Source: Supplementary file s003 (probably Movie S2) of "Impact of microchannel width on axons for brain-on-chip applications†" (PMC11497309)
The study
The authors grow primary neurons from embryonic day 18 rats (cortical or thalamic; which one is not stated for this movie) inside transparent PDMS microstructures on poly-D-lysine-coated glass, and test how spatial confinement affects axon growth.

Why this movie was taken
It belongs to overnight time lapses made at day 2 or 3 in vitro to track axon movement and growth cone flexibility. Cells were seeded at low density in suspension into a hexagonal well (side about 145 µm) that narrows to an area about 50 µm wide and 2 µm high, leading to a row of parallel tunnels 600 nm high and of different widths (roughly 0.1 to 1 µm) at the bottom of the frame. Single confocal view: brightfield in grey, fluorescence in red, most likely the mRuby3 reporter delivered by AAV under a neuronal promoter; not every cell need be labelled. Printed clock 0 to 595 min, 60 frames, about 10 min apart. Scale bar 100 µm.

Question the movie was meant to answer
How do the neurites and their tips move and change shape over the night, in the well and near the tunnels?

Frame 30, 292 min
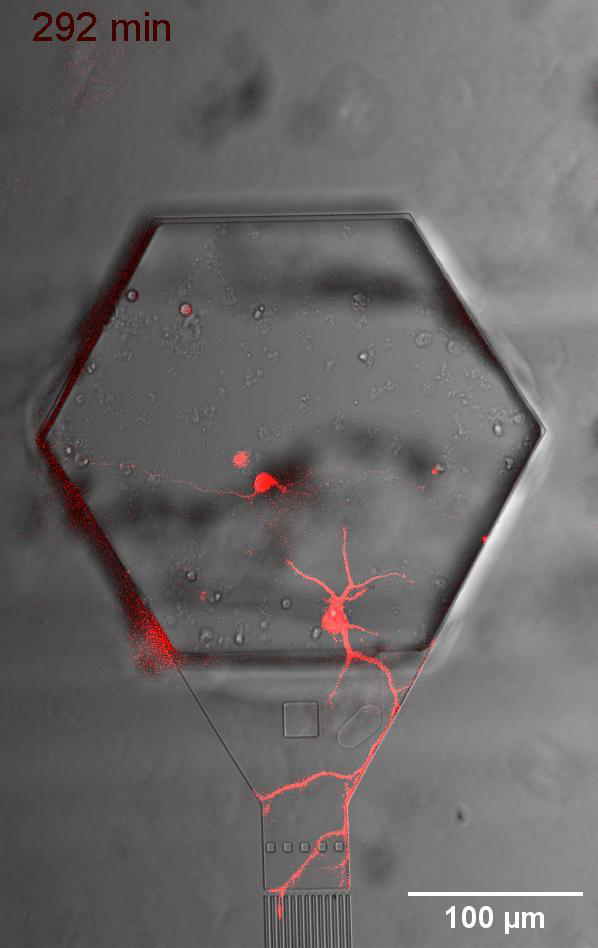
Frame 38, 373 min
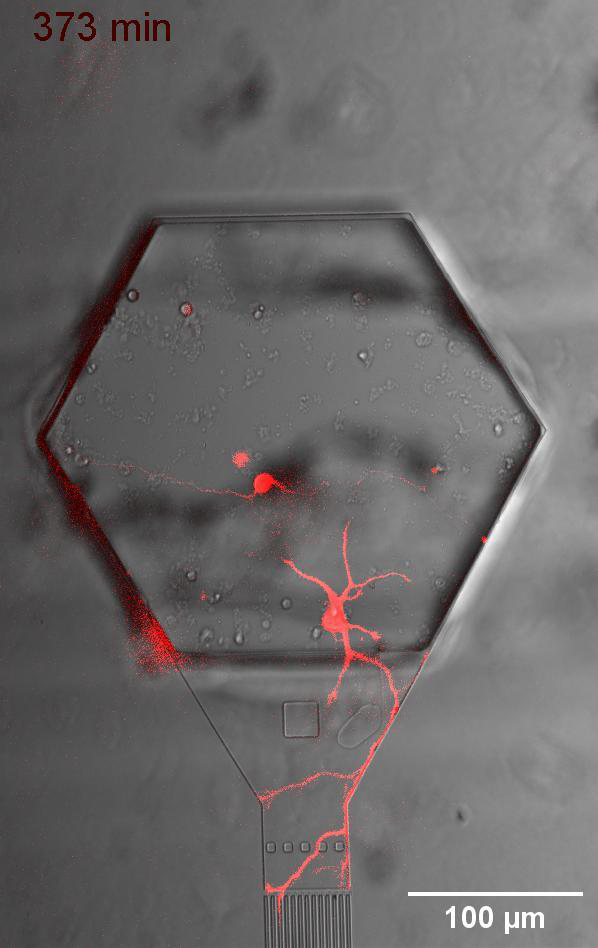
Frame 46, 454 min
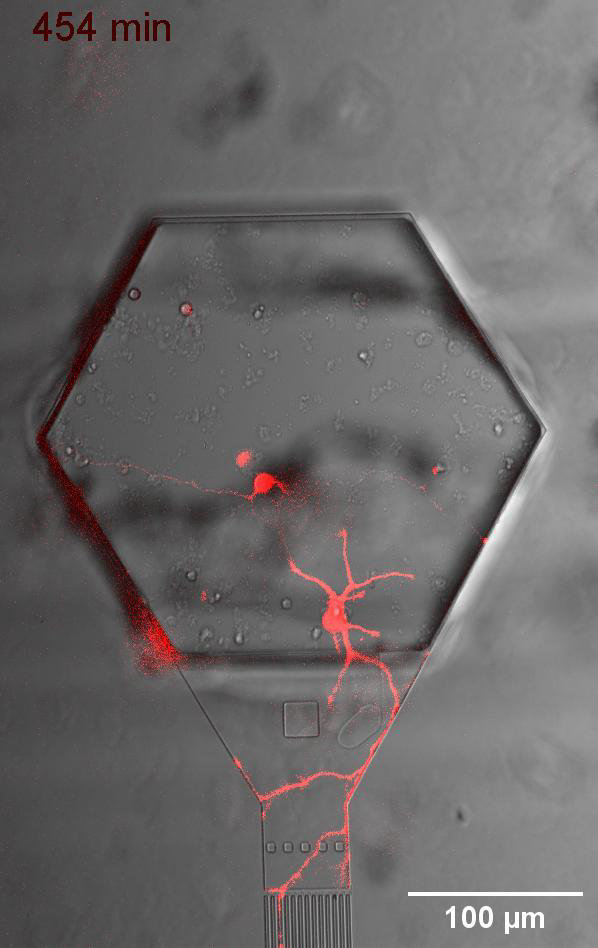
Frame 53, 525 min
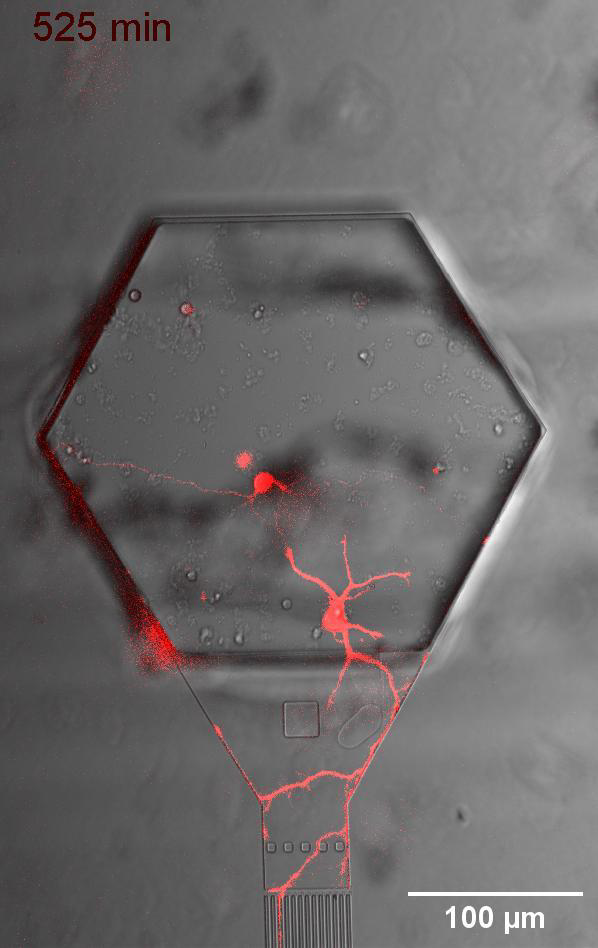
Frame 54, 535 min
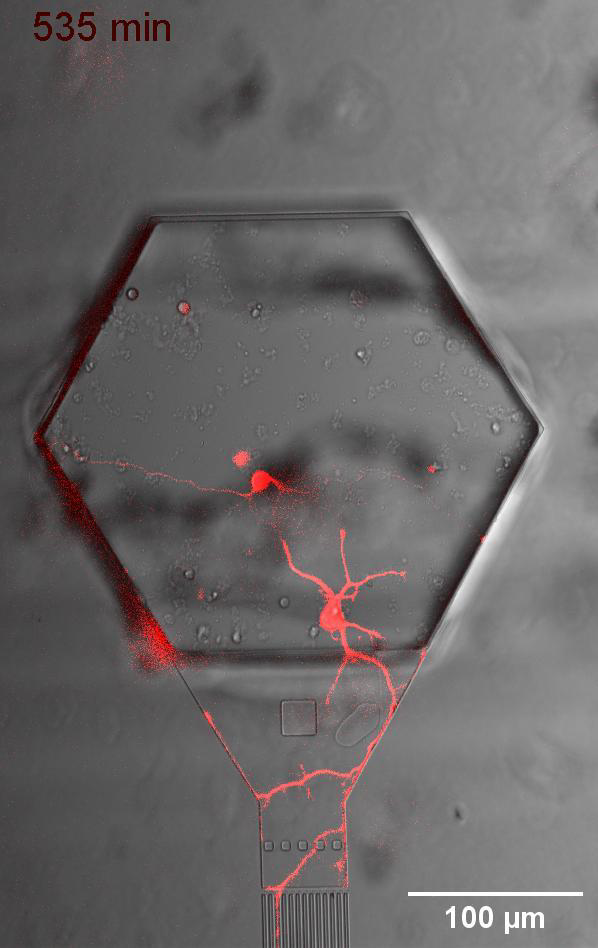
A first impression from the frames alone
Three distant tips of one neuron surge in the same 20 min after hours of stalling. Between 404 and 424 min the tunnel process runs out of the field (at least 15 µm), the crossing branch first climbs the far wall, and the left-hand neurite gains about 10 µm with a thick shaft. The tips are up to about 200 µm apart and in three settings: 600 nm tunnel, 2 µm-high area and open well. Local probing alone would not predict a shared onset. A cell-wide trigger is a guess: a calcium event, a pulse of transported material, or an outside change such as temperature or medium. Only the two axonal tips keep the gain, as if a common pulse were kept only where adhesion or microtubules held it. One coincidence in one cell is weak evidence.

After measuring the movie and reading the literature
Three tips of one neuron advance together once
In one nerve cell, three distant tips moved forward within the same half hour, once in ten hours; their starts are staggered and the coincidence cannot be told apart from chance, though a brief shared push to a few tips is not excluded.

This is one event in one neuron. Its axon forks into a tunnel process and a branch crossing to the far wall, while short neurites stay in the well. The first reader saw three distant tips surge between 404 and 424 min and guessed at a cell-wide trigger. No calcium or cytoskeletal marker was imaged, so any cause is untested.

What is seen: all three tips advance. The tunnel tip goes from 19 to at least 37 µm over frames 40-43. The left neurite goes from 33 to 46 µm over frames 41-43 and is back at 31 by frame 46. The crossing branch leaves its corner at frame 43 and gains about 70 µm by the end. Registration, brightness and codec checks show no step then.

What needs correcting: the starts fall in three successive intervals, and only one of three tips had truly stalled. The left shaft had thickened 100 min earlier. Of eight tips, four gained at least 6 µm and four did not.

Is it more than chance? The evidence is mixed. Against my reading, this window has the largest summed gain of 58 and is the only one with four tips advancing. That sum has P = 0.29 over the whole movie, 0.07 without the first five noisy windows and 0.04 over frames 6-45. For the three named tips P runs from 0.03 to 0.6 with the criterion; for the number of all eight tips, from 0.07 to 0.98. Over the night the tips show no general synchrony (P 0.6-0.75). Planted surges of six or eight tips are found, but those of four or five mostly missed. A surge of nearly every tip is therefore unlikely; one reaching a few tips is not excluded.

Local histories could suffice. The tunnel tip had probed and withdrawn, and in both other movies a tunnel axon pauses or withdraws before running. The paper notes slow entry and faster growth inside. Bursts followed by retraction in single neurites are published. The crossing branch did brighten just before its tip left the corner, a local hint of arriving material. Synchrony was not traced in the other movies.

The nearest work I opened describes neurites extending one at a time under soma-started actin waves. A joint surge would differ from that, but independent stop-and-go growth remains my preferred inference, at about 78%. Deciding needs one-minute sampling of many neurons, all tips scored blind, with calcium and actin reporters.

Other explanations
(a) Shared cell-intrinsic trigger acting on a few tips (calcium, contractility): about 13%. For: largest summed gain of 58 windows, only window with 4 tips at or above 6 µm, low P in some choices. Against: staggered starts, 4 of 8 tips uninvolved, single event. Mechanism untested.
(b) Pulse of transported material: about 5%. For: crossing-branch signal dips to 13.0 (f39) and recovers to 21.3 (f42) just before its tip leaves the corner. Against: soma and trunk flat, no moving packet in two kymographs. 10-min sampling could miss packets of about 2 µm/min.
(c) External change (temperature, medium, focus): about 3%. Against: no drift, brightness or contrast step. Temperature and medium were not recorded, and the second labelled cell is too faint to be a control, so only focus and motion are really tested.
(d) Detection or codec artefact for the whole event: about 1%. The bright tips are seen to move by eye.

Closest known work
Nearest, opened (selected passages): PMC13538037 (Nature 2026). Same: neurites of one neuron are coordinated by soma-started actin waves, with transient extension then retraction. Differs: only one neurite extends at a time, in unpolarized neurons, with actin imaged. Left as new, if real: joint rather than alternating extension of axon branches and a short neurite in an already branched neuron.
Also opened (selected passages): PMC4805541, actin waves give single-neurite growth bursts that fade after about 30 min, which fits the left neurite's transient gain. PMC5741660, disputes net growth from such waves. PMC3911915, growth of one branch with retraction of siblings (opposite sign). PMC5484694, axon growth with calcium waves that retract minor neurites (opposite sign).
Search abstract only: PMC3240471, resource competition.

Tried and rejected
Focus or brightness step: rejected. Codec refresh: rejected, though faint tips are clipped. Material pulse in soma or trunk: not seen. Second cell as control: too faint. Automatic patch counting in all three movies: in the main movie f41 is ordinary (9-31 of 58 windows score as high or higher), but the count picks up speckle and shaft changes (3 or more patches in 26-58 of 58 windows) and does not isolate tips, so it is not used as evidence. Low-threshold left trace gave spurious 50-59 µm values; replaced with threshold 40 and checked by eye. Dropouts up to a few frames in faint tips inflate early gains (f1-f5). Tunnel tip is censored from f43. Circular shifts assume steady behaviour although the crossing branch changes regime at f43.

